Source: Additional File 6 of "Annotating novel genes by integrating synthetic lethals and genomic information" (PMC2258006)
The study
The authors use a statistical model to pick, from two synthetic lethality screens in budding yeast (query genes arp1 and jnm1), candidate genes that may act in migration of the mitotic spindle, then test deletion strains of the candidates by live fluorescence microscopy.

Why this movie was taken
It is the wild-type reference for the Kar9 localization assay, with no candidate gene deleted. The caption describes a cell in metaphase; several cells are in the field, and which one is meant is not marked. Red is CFP-Tub1 (tubulin, so microtubules including the spindle); green is Kar9-YFP, a spindle positioning protein. It is a single panel with the two channels merged. Each frame is a maximum projection of 5 focal slices 0.4 µm apart; 10 frames, 10 s apart, covering about 100 s. There is no printed clock or scale bar.

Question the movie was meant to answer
In wild-type cells, where is Kar9 relative to the spindle and its two ends, and does its distribution change over the recording?

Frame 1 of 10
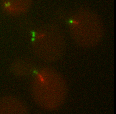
Budding yeast must bring its mitotic spindle to the neck and align it along the mother-bud axis before dividing. In other work, Kar9 does this early step: it rides the plus ends of astral microtubules through Bim1 and links them to the myosin Myo2, which walks along actin cables and draws one spindle pole toward the bud. Kar9 loads mostly on one pole's microtubules, usually the older pole's, so only one end is pulled budward. Dynein and dynactin, which includes Arp1 and Jnm1, later pull the spindle through the neck. Genes that become essential without dynactin are therefore candidates for the Kar9 route, and this wild type sets the standard for judging their deletions.

Three cells each hold a short CFP-Tub1 bar, consistent with a preanaphase spindle, and Kar9 is already one-sided in all three. In the lower cell, Kar9 lies just beyond the spindle end facing a faint, smaller cell body, probably its bud, with none detectable at the opposite end. The right-hand cell has one compact Kar9 focus touching a spindle end. In the middle cell, several Kar9 foci lie across from one spindle end with a gap between, probably on astral plus ends whose microtubules are too dim to see.

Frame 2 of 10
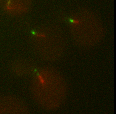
Kar9 redistributes within 10 s yet stays at the same end of each spindle, as expected if it rides dynamic astral microtubules. In the middle cell, the row of foci gives way to one compact focus near the row's former far end, and the cell's total Kar9 signal falls by more than half while the remaining focus is no brighter than would suit one of the earlier spots. The extra foci therefore did not simply merge into it. Either Kar9 was lost with a second microtubule or left the imaged slices, or one sweeping Kar9 body was caught at several positions while the first stack was taken; in other work cells usually carry a single Kar9 body (PMC9859758). The spindle end facing the focus has swung toward it, so the bar now tilts the other way, and the remaining microtubule probably tugged or pivoted the pole.

In the lower cell, the Kar9 patch has separated into two spots in line with the spindle, one beside the pole and one farther out toward the presumed bud. This fits Kar9 at the pole and at the plus end of a microtubule too dim to see, perhaps one that is growing. Its spindle barely moves, nor does the right-hand cell's, where Kar9 still touches one end.

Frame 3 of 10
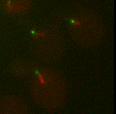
Kar9 draws back toward the spindle poles without changing ends, which fits shortening of the astral microtubules that carry it. In the lower cell, the two spots become one patch beside the pole facing the presumed bud. The spindle does not advance toward the bud, so this looks more like a plus end shrinking freely than one held at the cortex and reeling the pole in. Any growth suggested in the last note was therefore brief, though the outer Kar9 could instead have come off its microtubule or left the imaged slices.

In the right-hand cell, Kar9 changes from an elongated patch to a rounder focus at the same pole, and the spindle's Kar9-free end tips slightly. The middle cell keeps one compact focus, still separated from its pole, while the spindle partly reverses its tilt. Such small swings probably reflect a changing balance of forces on a loosely tethered spindle, not net travel toward the bud.

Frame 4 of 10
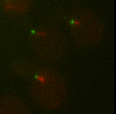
The lower cell's Kar9 draws right back to its pole while the spindle pivots, the Kar9-bearing pole sweeping sideways. The gap between Kar9 and pole halves, so Kar9 has now withdrawn from near the junction with the presumed bud, which continues the microtubule shortening suggested in the last note. The axis points more directly at the presumed bud, but the leading pole comes little closer, so this step is orientation rather than migration. Kar9 on a short astral microtubule swept along the cortex by Myo2 could turn the pole this way. A microtubule pushing on the cortex, or dynein, could also do it, and no actin or motor is visible to decide.

The bar also looks shorter and thicker with a hint of two strands, because the Kar9-free end draws in as well. It probably tilted in depth or moved while the slices were taken; true shortening cannot be judged from a projection.

Kar9 keeps to the same end in the middle and right-hand cells, whose spindles barely move. A very faint speck beyond the right-hand cell's focus may be Kar9 on a longer microtubule.

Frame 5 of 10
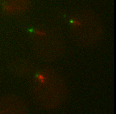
In the middle cell, Kar9 steps outward and stretches, and its spindle pole follows only part of the way while the Kar9-free end stays nearly in place. The gap between focus and pole widens slightly, so this looks more like Kar9 carried out on a growing or sweeping plus end than a pole reeled in at a fixed distance. The pole's partial shift could still reflect some Myo2-driven pull.

In the right-hand cell, the faint speck persists and is now clearer, which strengthens the idea that it is Kar9 on the plus end of a longer astral microtubule from the same pole. The speck lies outside the edge of the mother's CFP-Tub1 haze, so it is probably inside a bud too dim to see well. Most Kar9 stays beside that pole, at the mother's edge.

The lower cell's spindle swings partly back, so the better alignment of the last note was not held. Its Kar9 dims and spreads beside the pole while the other cells' foci stay bright, so general bleaching is unlikely; Kar9 may have left the microtubule or moved out of focus. If Kar9 was supplying a sideways pull, that pull has probably weakened.

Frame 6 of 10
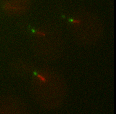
Kar9 returns to a compact, brighter focus at the same pole of the lower cell's spindle, now lying slightly farther toward the presumed bud and nearly in line with the bar. The dimming in the last note was therefore not lasting loss; Kar9 probably reloaded or came back into the imaged slices, so weakened pull is less certain. The spindle is again a single slender bar, supporting tilt or motion during the slices as the cause of its stubby look.

In the right-hand cell, the outer Kar9 speck brightens and shifts sideways at about the same distance from the main focus, while the spindle rotates in the same sense. Such coupled turning fits a microtubule joining speck and pole, swept along the cortex, though whole-nucleus rotation could do it too.

The middle cell's main focus drops back toward its pole, undoing the outward step, and a faint speck appears beyond it, possibly Kar9 on a second microtubule. Kar9 stays one-sided in all three.

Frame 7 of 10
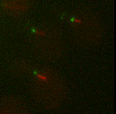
The lower cell's spindle pivots again, this time about its Kar9-bearing end: Kar9 and that pole hold nearly still while the Kar9-free end swings aside, leaving the bar out of line with the Kar9 focus. A pole tethered through Kar9 with the opposite end loosely held would behave this way, but a microtubule from the Kar9-free pole pushing or pulling at the cortex could also do it, as could nuclear rotation. The improved alignment of the last note is partly lost.

In the right-hand cell, the outer Kar9 resolves into two faint spots while the main focus and spindle step away from them together. That widening gap argues against the outer Kar9 reeling the pole in just now. The spots may mark two astral plus ends, or one that moved between slices.

The middle cell's faint outer speck is no longer distinct, so a second microtubule there remains unsupported. Kar9 is still at one end of every spindle.

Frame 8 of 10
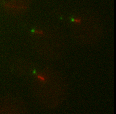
The three Kar9-bearing ends now behave differently, as expected if each cell's astral microtubules grow and shrink independently. In the lower cell, Kar9 stretches and moves outward while its pole slips slightly back, widening the gap. This looks like a growing plus end carrying Kar9 away rather than a pull on the pole, and it returns Kar9 close to where the presumed bud joins the mother. The bar also turns partly back toward the Kar9 focus, so the last note's misalignment eases.

In the middle cell, the spindle shifts toward Kar9 by more than Kar9 itself moves, narrowing the gap. This adds to a slow creep: the spindle now lies about half its length nearer the Kar9-bearing edge of the cell than at the start, while the cell body has hardly moved. A plus end held at the cortex as its microtubule shortens would draw a spindle this way, though a tilt in depth could contribute.

In the right-hand cell, the two outer spots give way to one, still well separated from the main focus. That favours a single moving plus end, but loss of a second cannot be excluded. No spindle has gained Kar9 at its other end.

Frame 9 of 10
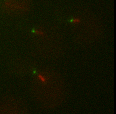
The lower cell's spindle swings into line with its Kar9 focus. Kar9 stays in place and rounds up, while the bar rotates with little net travel until its axis points almost straight at the focus. The gap to the pole neither widens nor closes, so the outward growth suggested in the last note did not visibly continue. A taut astral microtubule, held at the cortex through Kar9, could straighten the spindle this way, but free nuclear rotation could too.

In the right-hand cell, the distant Kar9 speck disappears and only a trace remains just beyond the main focus. Retraction would have to cover more than a spindle length in 10 s, faster than typical yeast microtubule shortening, so Kar9 more likely detached or left the imaged slices. The spindle and its main focus step slightly back toward the lost speck's side, partly undoing their earlier retreat.

The middle cell barely changes. Kar9 remains one-sided in all three.

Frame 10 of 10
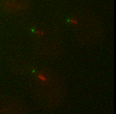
The right-hand cell's spindle moves toward its Kar9-bearing side by about two-fifths of its own length, Kar9 leading and its Kar9-free end tilting aside. The other spindles and the cell bodies do not share this step, so stage drift is unlikely. Being led by one pole fits pulling on an astral microtubule, through Kar9 and Myo2 or dynein; pushing from the opposite pole is possible. Kar9 dims and its outer trace is gone, so how much pull it supplies is unclear. The movement is probably budward, because the earlier outer Kar9 lay beyond the mother's edge on this side, although no bud is distinct.

In the lower cell, Kar9 moves slightly outward, widening the gap, while the spindle rotates through the line to its Kar9 focus and ends only slightly off it on the other side. The axis stays close to the line joining mother and presumed bud. A microtubule growing beyond a loosely held pole fits this better than a taut tether. The middle cell's Kar9 also edges outward, but its spindle barely moves.

Across about 100 s, wild-type Kar9 shifts position and brightness yet is never detected at the opposite spindle end, the asymmetry against which deletion strains can be judged.

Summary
Budding yeast must place the mitotic spindle at the neck before dividing. From other work, Kar9 rides astral microtubule plus ends through Bim1 and links them to Myo2, which draws one pole budward; dynein acts later. Here three cells keep short, preanaphase-like CFP-Tub1 spindles throughout, each with Kar9 beyond one end. By 10 s the middle cell's row of Kar9 foci becomes one focus, with more than half the Kar9 signal lost, and its spindle tilts; by 70 s that spindle has crept about half its length toward its Kar9 side. In the lower cell, Kar9 withdraws to its pole by 30 s, then moves out again toward the junction with the presumed bud. Its spindle swings back and forth but starts about 30° off the mother-bud axis and stays within about 15° of it from 50 s on. The right-hand cell shows a second, distant Kar9 speck from about 30 to 70 s, gone by 80 s; by 90 s its spindle steps toward its Kar9 side. Kar9 probably follows growing, shrinking and sweeping astral microtubules, but these are too dim to see, so the pulling force is inferred. The movie shows reorientation and short shifts, not passage through the neck.

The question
Largely answered for asymmetry. Kar9 lies at or just beyond one spindle end in all three well-placed cells, in every frame, and is never detected at the other end; weak signal along the lower spindle follows the tubulin and is probably bleed-through. In the companion tvp38Δ movie a second, weaker Kar9 focus is plain at the other end, so such a focus would have been seen here. Its distribution changes within that side: foci vanish (frames 1–2), an outer speck comes and goes (frames 4–9), and the lower cell's Kar9–pole gap closes (frames 2–4) and reopens (frames 6–10). Whether Kar9 sits on the pole or on a plus end is not resolved, nor is which pole is older. The lower cell has a likely bud on its Kar9 side; in the other two, Kar9 reaching past the mother's edge and a faint haze there suggest buds on the same side. Fading signal by the end could hide very weak Kar9 at the opposite end.

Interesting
1. The lower cell's Kar9 closes about two-thirds of a spindle length on its pole between 10 and 30 s and regains most of that by 90 s, with little spindle travel. If the spindle is about 1–1.5 µm, this is roughly 2–3 µm/min inward and 0.6–1 µm/min outward, within the range of yeast astral microtubule shrinkage and growth (PMC6754230). Kar9 may be riding one microtubule that bears little load. I am fairly sure of the gap, less of the cause. Brighter tubulin and a pole marker such as Spc42 would test it.

2. The right-hand cell holds Kar9 near the pole and at a distant speck together (frames 4–8), the speck lying beyond the mother's edge, probably in a bud. One pole may carry two Kar9-bearing microtubules, or one with Kar9 at both pole and tip. The two pools are clear; their linkage is a guess. Faster imaging with Bim1 and a brightfield outline would help.

3. A cell cut off by the field edge has a longer tubulin line, bent in frame 3, and its Kar9, bright in frame 1, is only a faint trace at the field edge from about frame 5. This could be a later mitotic stage losing Kar9, or a spindle plus astral microtubule with Kar9 leaving view. I am unsure; wider-field, bleaching-corrected imaging with a pole marker would decide.

